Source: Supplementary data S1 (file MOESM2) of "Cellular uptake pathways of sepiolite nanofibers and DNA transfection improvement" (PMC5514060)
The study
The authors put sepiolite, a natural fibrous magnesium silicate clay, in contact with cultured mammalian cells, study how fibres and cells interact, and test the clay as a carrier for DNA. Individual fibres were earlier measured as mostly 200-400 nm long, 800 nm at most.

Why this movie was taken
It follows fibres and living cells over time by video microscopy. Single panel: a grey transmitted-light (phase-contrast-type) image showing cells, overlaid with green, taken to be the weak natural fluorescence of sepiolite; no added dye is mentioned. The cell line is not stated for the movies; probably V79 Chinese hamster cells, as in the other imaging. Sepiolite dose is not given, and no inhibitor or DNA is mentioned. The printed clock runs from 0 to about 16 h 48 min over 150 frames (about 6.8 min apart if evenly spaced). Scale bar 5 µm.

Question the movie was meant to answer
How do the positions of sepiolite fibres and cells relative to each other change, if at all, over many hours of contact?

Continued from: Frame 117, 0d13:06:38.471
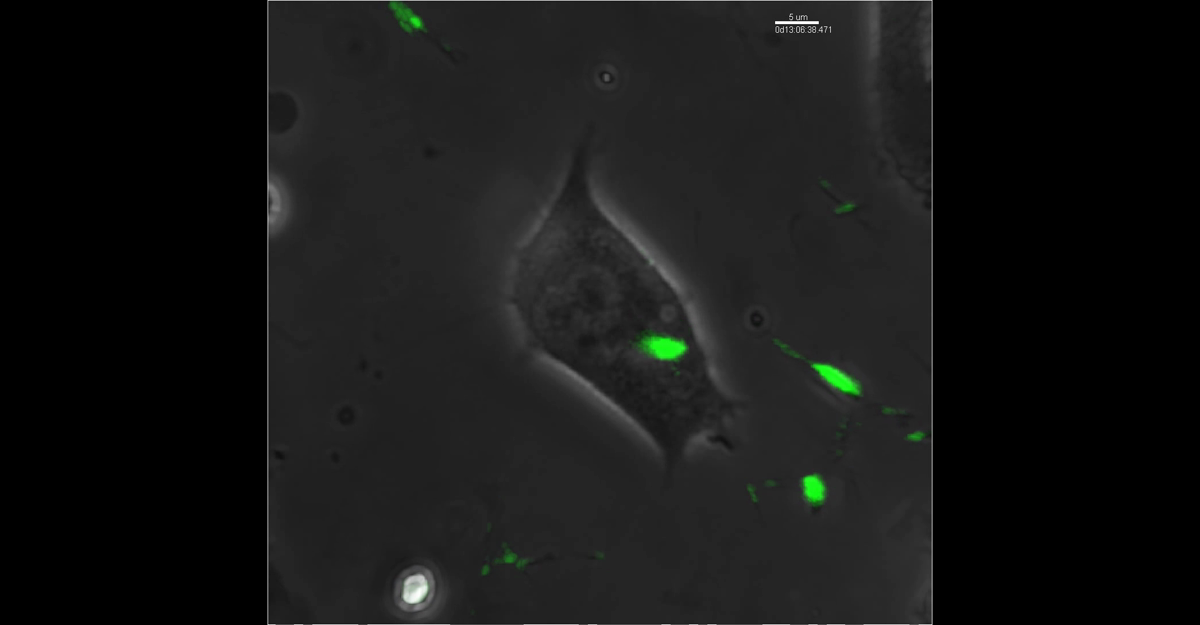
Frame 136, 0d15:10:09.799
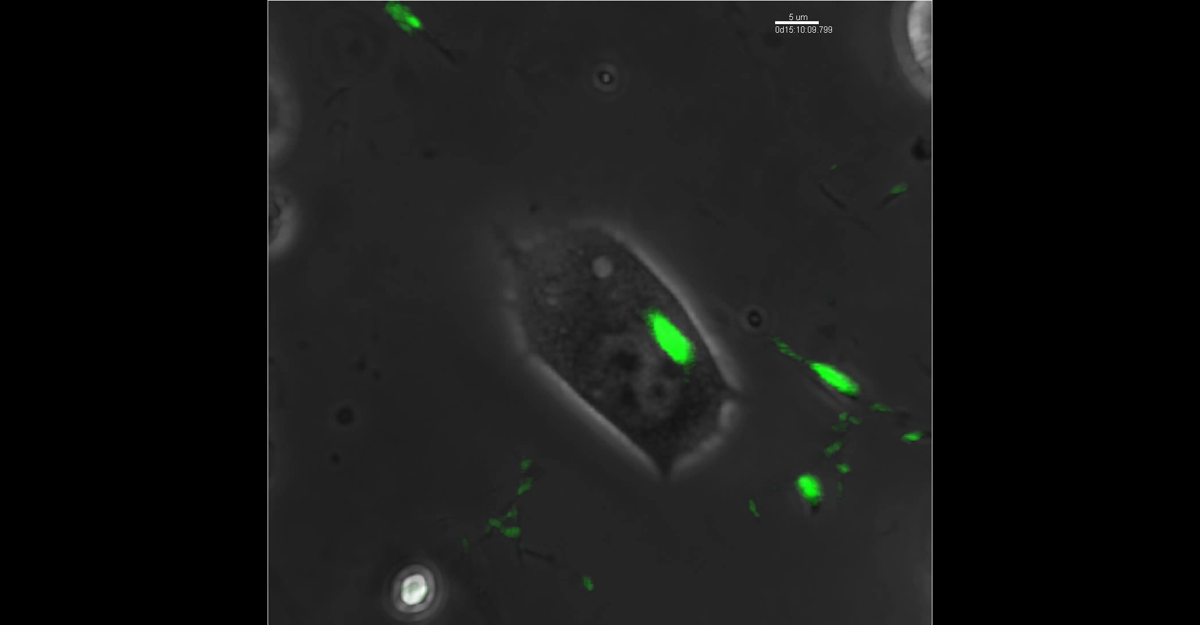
The partner cell gives up its spindle shape. It ruffles its thin old front once more, at 13:45, then withdraws it, mostly after 14:11, ending about 12 µm shorter there with a broad, ruffled edge. Its rear corners stay in place, probably held by adhesions while contraction redistributes the cell body.

The nucleus travels roughly 10 µm rearward, mostly after 14:11, and passes the bundle. The bundle first moves 2-3 µm rearward by 13:45, then about 4 µm back toward the old front between 14:11 and 14:50. This opposed movement is the clearest evidence yet that the nucleus does not hold the clay, and one uniform cytoplasmic flow cannot explain both. The bundle also turns 50-60 degrees and lengthens to about 9 µm, so its earlier shortening was depth tilt, not breakdown.

The large pale vesicle that lay against the bundle leaves it after 14:24 and travels about 8 µm to just behind the withdrawn front by 15:10. It is about 2.5 µm wide and already existed, so it is not a new macropinosome; it moves the same way as the clay, but farther. A few smaller pale vesicles lie nearby, their origin unclear. A free bundle appears at 14:11 and vanishes by the next frame without visible contact. Uptake remains unproven.

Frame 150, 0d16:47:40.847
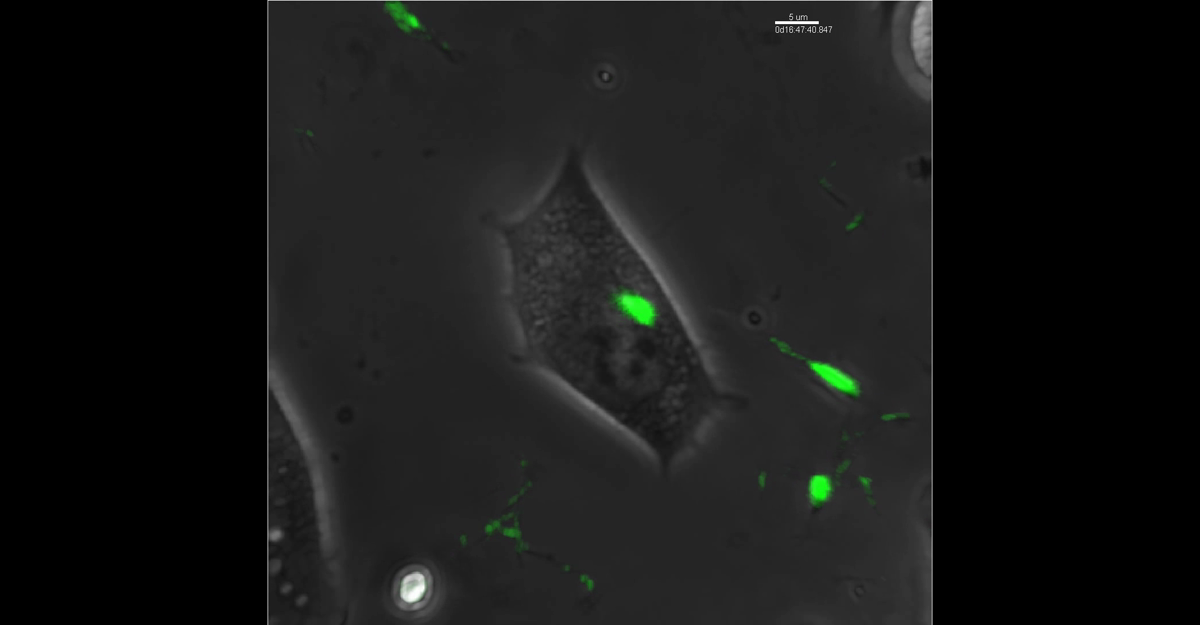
The partner cell rebuilds the front it had just withdrawn. By 15:29 a pointed process reaches about 8 µm beyond the earlier edge; it then mostly holds, ruffling at its tip, while smooth concave flanks form and the lowest rear corner stays in place. Actin assembly probably drives the extension, with contraction between adhesive corners shaping the flanks.

Over the same 20 min the bundle moves about 4 µm toward that front, the nucleus about 2.5 µm and a pale vesicle about 6 µm, as expected if cytoplasm flows into the spreading end. The bundle continues almost 3 µm farther by 15:42, then settles back by about 2 µm, levels by roughly 25 degrees, partly tilts back and shortens to between 5 and 6 µm, probably tipping in depth. The vesicle is later lost as the cytoplasm becomes granular; breakup into smaller vesicles is possible, as is a focus change.

Another cell with pale, clay-free vesicles spreads into the field. After more than 15 h of contact, the partner keeps its bundle, mobile but never visibly released, while free bundles stay outside. This shows durable association, not proven uptake.

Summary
The partner cell, an adherent and probably V79 fibroblast-like cell, captures a sepiolite bundle and carries it for the rest of the movie. The bundle lies free at 0:00. A small fold stands out from the partner's margin beside it at 0:45, and the bundle swings onto that point by 0:58. It is drawn roughly 7 µm over the cell by 1:31, and sits beside the nucleus by 3:02. Adhesion to the membrane coupled to inward actin flow probably does this; engulfment may follow but is not shown.

The cell then repeatedly ruffles, spreads and retracts different ends. The clay shifts with this reshaping, sometimes with the nucleus and sometimes against it, most clearly after 14:11. It remains within the cell outline at 16:47.

The strand to the adjoining cell thins and refills several times before its visible link is lost by 11:35. Two neighbours round up among the clay. The broad one retracts at 2:42, is round by 3:02 and shows two lobes by 4:33. One on the opposite side rounds by 3:54, shows a notch and a smaller lobe at 5:18-5:25 and respreads from 5:38. Both sequences are consistent with division, the first more clearly than the second. Free bundles meanwhile turn, drift, settle or vanish from view without touching a cell.

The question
The movie answers this partly. It clearly shows positions changing: the bundle goes from outside the partner (0:00), through edge contact (0:58) and inward transport (1:31), to a position beside the nucleus (3:02), and still overlaps the cell at 16:47. Two fixed particles keep their spacing and drift together by less than 3 µm over the whole movie, so stage drift cannot explain this. The bundle moves and tilts but is never visibly released, while from 5:12 two free bundles nearby stay outside. A broad neighbour also carries a bundle until it rounds after 2:36.

Durable association is therefore well supported in one cell. Whether the clay is internalised, on top or underneath is not answered, because the view is a projection without a membrane marker.

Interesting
1. The nucleus and clay move independently. The nucleus rotates while the bundle stays nearly fixed (5:12-5:31, 5:38-6:04), and they move oppositely after 14:11. Cortex or cytoskeleton may hold the clay. The movement is fairly certain, its mechanism is not. Test: membrane, actin and nuclear labels in 3D, with actin, myosin or microtubule inhibitors.

2. Pale vesicles appear behind ruffles without detectable clay (4:07, 4:59, 6:10). Cells may take up fluid by macropinocytosis while large bundles are handled separately. Confidence is moderate for macropinocytosis and low for clay exclusion. Single fibres may be too faint to detect, and the isolated particle loses most of its fluorescence between 3:21 and 4:46 while still in place. Test: fluorescent dextran, EIPA and brightly labelled fibres.

3. The strand between cells thins to about 1 µm, then refills (6:23-6:49, 7:54-8:20, 10:04-10:24). Persisting adhesion may let protrusion restore contact after contraction. The thinning and refilling are clear, their cause is uncertain. Test: cadherin and myosin imaging, with and without clay.

